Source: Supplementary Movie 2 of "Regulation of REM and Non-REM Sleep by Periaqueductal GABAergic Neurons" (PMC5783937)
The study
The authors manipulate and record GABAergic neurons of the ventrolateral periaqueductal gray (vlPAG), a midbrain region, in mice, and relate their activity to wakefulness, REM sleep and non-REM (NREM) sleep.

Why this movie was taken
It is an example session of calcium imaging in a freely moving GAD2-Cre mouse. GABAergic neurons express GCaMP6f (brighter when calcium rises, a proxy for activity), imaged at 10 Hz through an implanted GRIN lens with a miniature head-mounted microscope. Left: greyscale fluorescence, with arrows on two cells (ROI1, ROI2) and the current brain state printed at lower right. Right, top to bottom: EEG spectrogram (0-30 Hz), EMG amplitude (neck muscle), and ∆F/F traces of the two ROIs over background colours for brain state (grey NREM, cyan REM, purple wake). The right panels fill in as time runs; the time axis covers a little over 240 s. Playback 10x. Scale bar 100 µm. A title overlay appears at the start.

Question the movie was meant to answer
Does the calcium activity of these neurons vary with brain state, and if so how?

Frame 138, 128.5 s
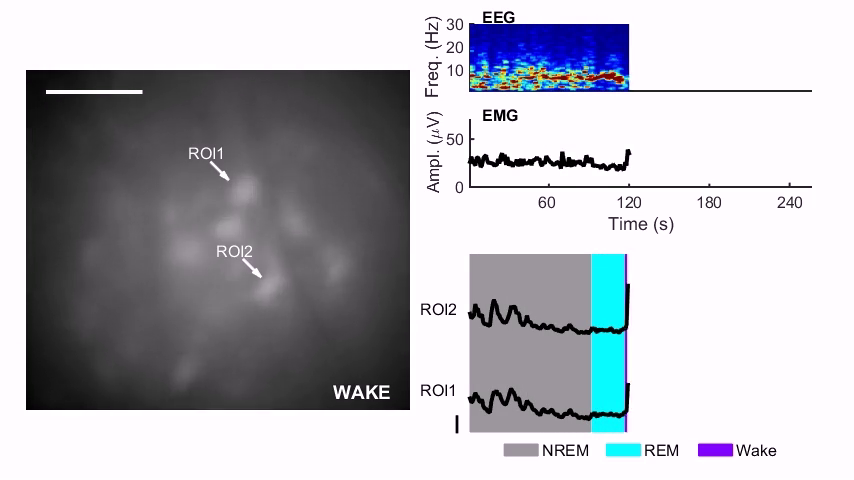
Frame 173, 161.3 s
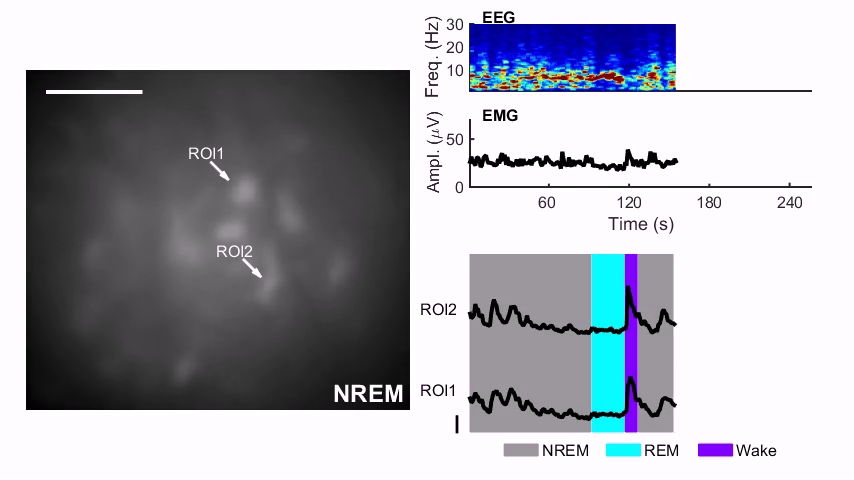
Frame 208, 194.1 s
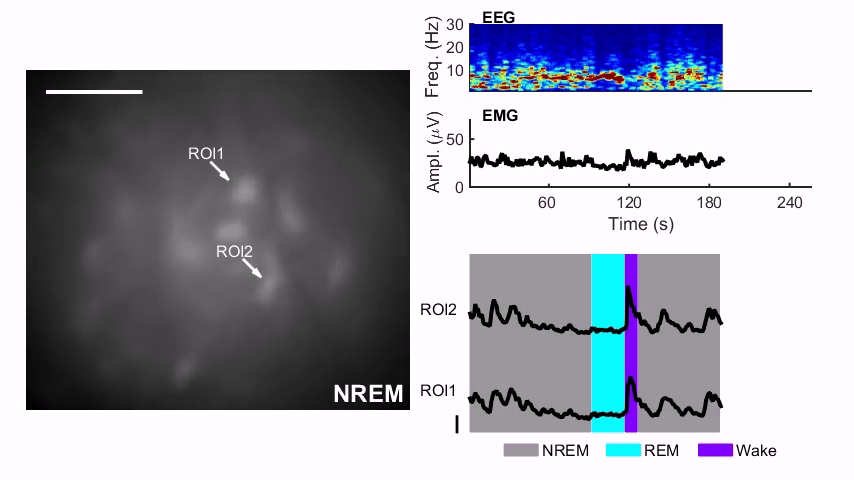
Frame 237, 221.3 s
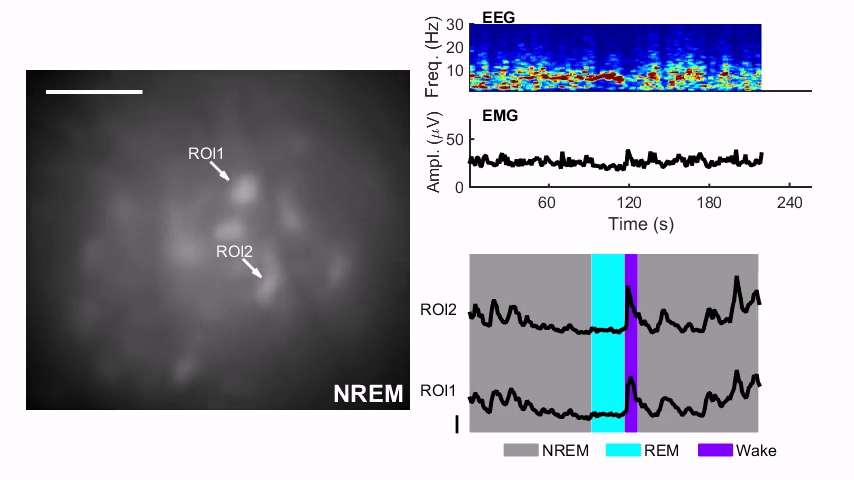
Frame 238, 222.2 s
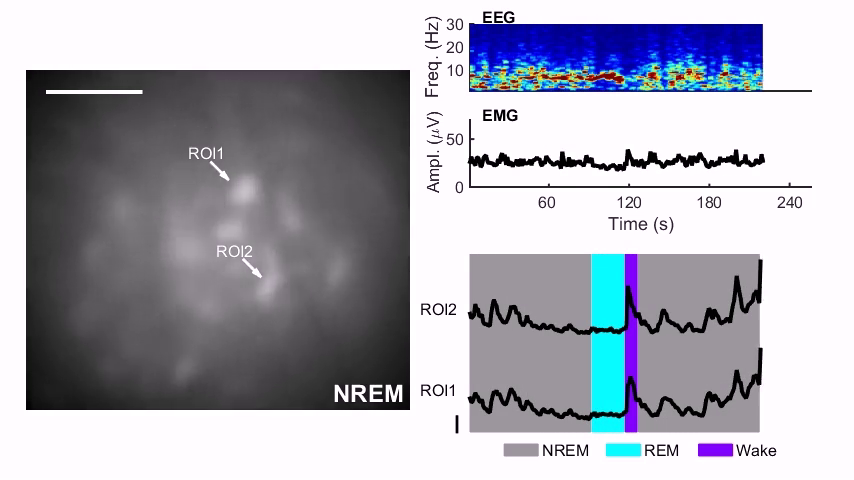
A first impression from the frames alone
A near-regular calcium rhythm of about 18 s in vlPAG GABAergic neurons during NREM. Seen: once sleep resumes, both cells peak near 146, 165 (small), 182, 200 and 218-219 s. These four successive intervals are all about 17-19 s although peak height varies several-fold. Early NREM peaks near 5, 19, 33 and 44 s are 11-14 s apart. Established: slow noradrenergic and sigma fluctuations in mouse NREM usually run on a scale of tens of seconds up to about a minute. Inference: the cells may carry a faster slow rhythm whose amplitude, more than its period, is modulated. It could come from a local oscillator, from rhythmic arousal input, or from a vascular or neuropil oscillation. My notes described only irregular swings and a cycle of about a minute. Caveats: times are read by eye to 1-2 s, there are only four intervals, the expected peaks near 237 and 255 s do not appear clearly, and the 165 s bump is largely shared with the glow.

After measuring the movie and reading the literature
Irregular sleep surges, not an 18-second clock
During non-REM sleep in this one recording, two midbrain cells brighten together every 14 to 28 seconds after a brief awakening, but the spacing is too uneven and the movie too short to show a regular 18-second rhythm.

The claim needed a spectral peak, even intervals and a repeat elsewhere. Those tests came out against a fixed 18 s rhythm; the decisive one, hours of raw data, cannot be run here.

vlPAG GABAergic cells are mostly silent in REM sleep. The first reader noticed that after a brief awakening two marked cells brightened about every 18 s through non-REM sleep, and proposed a rhythm of steady period and varying height.

The surges are real: five peaks appear in 2 of 2 marked cells, in the plotted traces and in the pixels, without meaningful movement. The steady period is not shown. Intervals in the plotted ROI2 are 19, 14, 21 and 18 s, flanked by gaps near 27 s. One peak is a plateau with two tops. Another, near 165 s, shrinks to 1-2 grey levels when the surrounding glow is removed; the other four survive. Noise with similar memory gives equally even runs in 8-9% of trials, and the full bout shows no spectral peak beyond noise (p 0.25-0.49 or 0.10-0.19, by null). The claimed window alone is borderline in raw traces under one null (0.05-0.06). A planted rhythm as strong as the noise is always found, one of half that amplitude only 21 times in 60, so a weak rhythm is possible.

Some results go against me. Early non-REM has three peaks 12-13 s apart that do exceed noise. The identified unit in Movie 1 bursts three times about 19 s apart, and its fragments exceed noise at 16 and 9.5 s. But each fragment favours another period and holds few cycles, so a drifting rhythm stays a rival, at about 18%.

What do the surges accompany? In the later bout, EEG power at 6-9 and 10-15 Hz falls as calcium rises (r -0.65 to -0.71, p 0.004 or less), also after glow subtraction, and the EEG reading passes a REM theta check. Earlier EEG values from checks were mis-scaled and are withdrawn. Event by event the link is softer: 5 of 6 late surges fall in a 10-15 Hz dip (p 0.053); the exception is the doubtful 165 s bump. Neck muscle does not follow late surges. A shared fluctuation in arousal is my inference; its cause is untested.

The source paper plots such surges (Figs 3b, 4b) without analysing them; Fig. 5 and Supplementary Fig. 11 average them away. Minute-scale infraslow modulation of REM-off midbrain neurons is already reported (PMC13270127). What remains is ordinary irregular fluctuation in one session.

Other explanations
1. A true rhythm whose period drifts (11-14 s early, about 16-19 s later): about 18%. For: early NREM excess, p 0.000-0.018; unit fragments exceed the 1/f null at 16.3 s (p 0.033) and 9.5 s (p 0.005). Against: post-wake p 0.10-0.49 over the full bout; each fragment favours another period and holds only 3-6 cycles; the unit trace was digitised from an already binned plot. Power: a planted 18 s rhythm as large as the noise was detected 60/60, one of half that amplitude 21/60, so a weak rhythm is not excluded.
2. Out-of-focus glow, neuropil or vascular signal alone: about 10%. For: r 0.95 with the background; the glow has the clearest 18 s autocorrelation. Against: 4 of 5 peaks survive ring subtraction in both ROIs, and one unit bursts too. The 165 s bump may well be glow.
3. Motion, splice or display artefact: about 2%. Shifts <=0.15 px; plot and pixels agree. Shift does correlate with brightness (0.6-0.7), but is far too small to make these surges.

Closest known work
Nearest, opened: PMC13270127, Neuropixels in mouse midbrain and pons including PAG. REM-off neurons show infraslow (about minute-scale) modulation in NREM, opposed to REM-on neurons; the infraslow population component tracks EEG sigma power. Same: REM-off midbrain cells, NREM fluctuation tied to EEG. Differs: minute scale, spikes, mixed cell types. Left as new: only the shorter spacing in vlPAG GABAergic calcium, in one session and with no proven period.
PMC9592589 (opened): neighbouring dDpMe GABAergic neurons, REM-inactive; no slow rhythm in the passages read.
Not opened, search text only: PMC11968106, dentate calcium at 0.01-0.03 Hz in NREM; PMC13524380, locus coeruleus noradrenaline bouts near 0.02 Hz gating spindles, a candidate drive but slower; PMC5686119, human cyclic alternating pattern near 25 s, a lead only.

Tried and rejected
Fixed 18 s period: not above two noise models by spectrum or interval evenness. EMG as pacemaker: no late coupling; its own spectral peak is 27 s. Delta (1-4 Hz) coupling in late NREM: p 0.26-0.74; one early value in ROI1 (0.55 at lag -5 s, p 0.020) was not matched in ROI2. Glow alone: 4 of 5 peaks survive subtraction. Motion: too small.
MY OWN ERROR: the EEG bands in checks are wrong, because the panel was cropped to its lower half and frequencies mis-scaled (REM theta check failed). All EEG values from those calls are withdrawn; a check uses the calibrated axis. EMG values in a check stand. Figs 3b and 4b could only be read by eye.

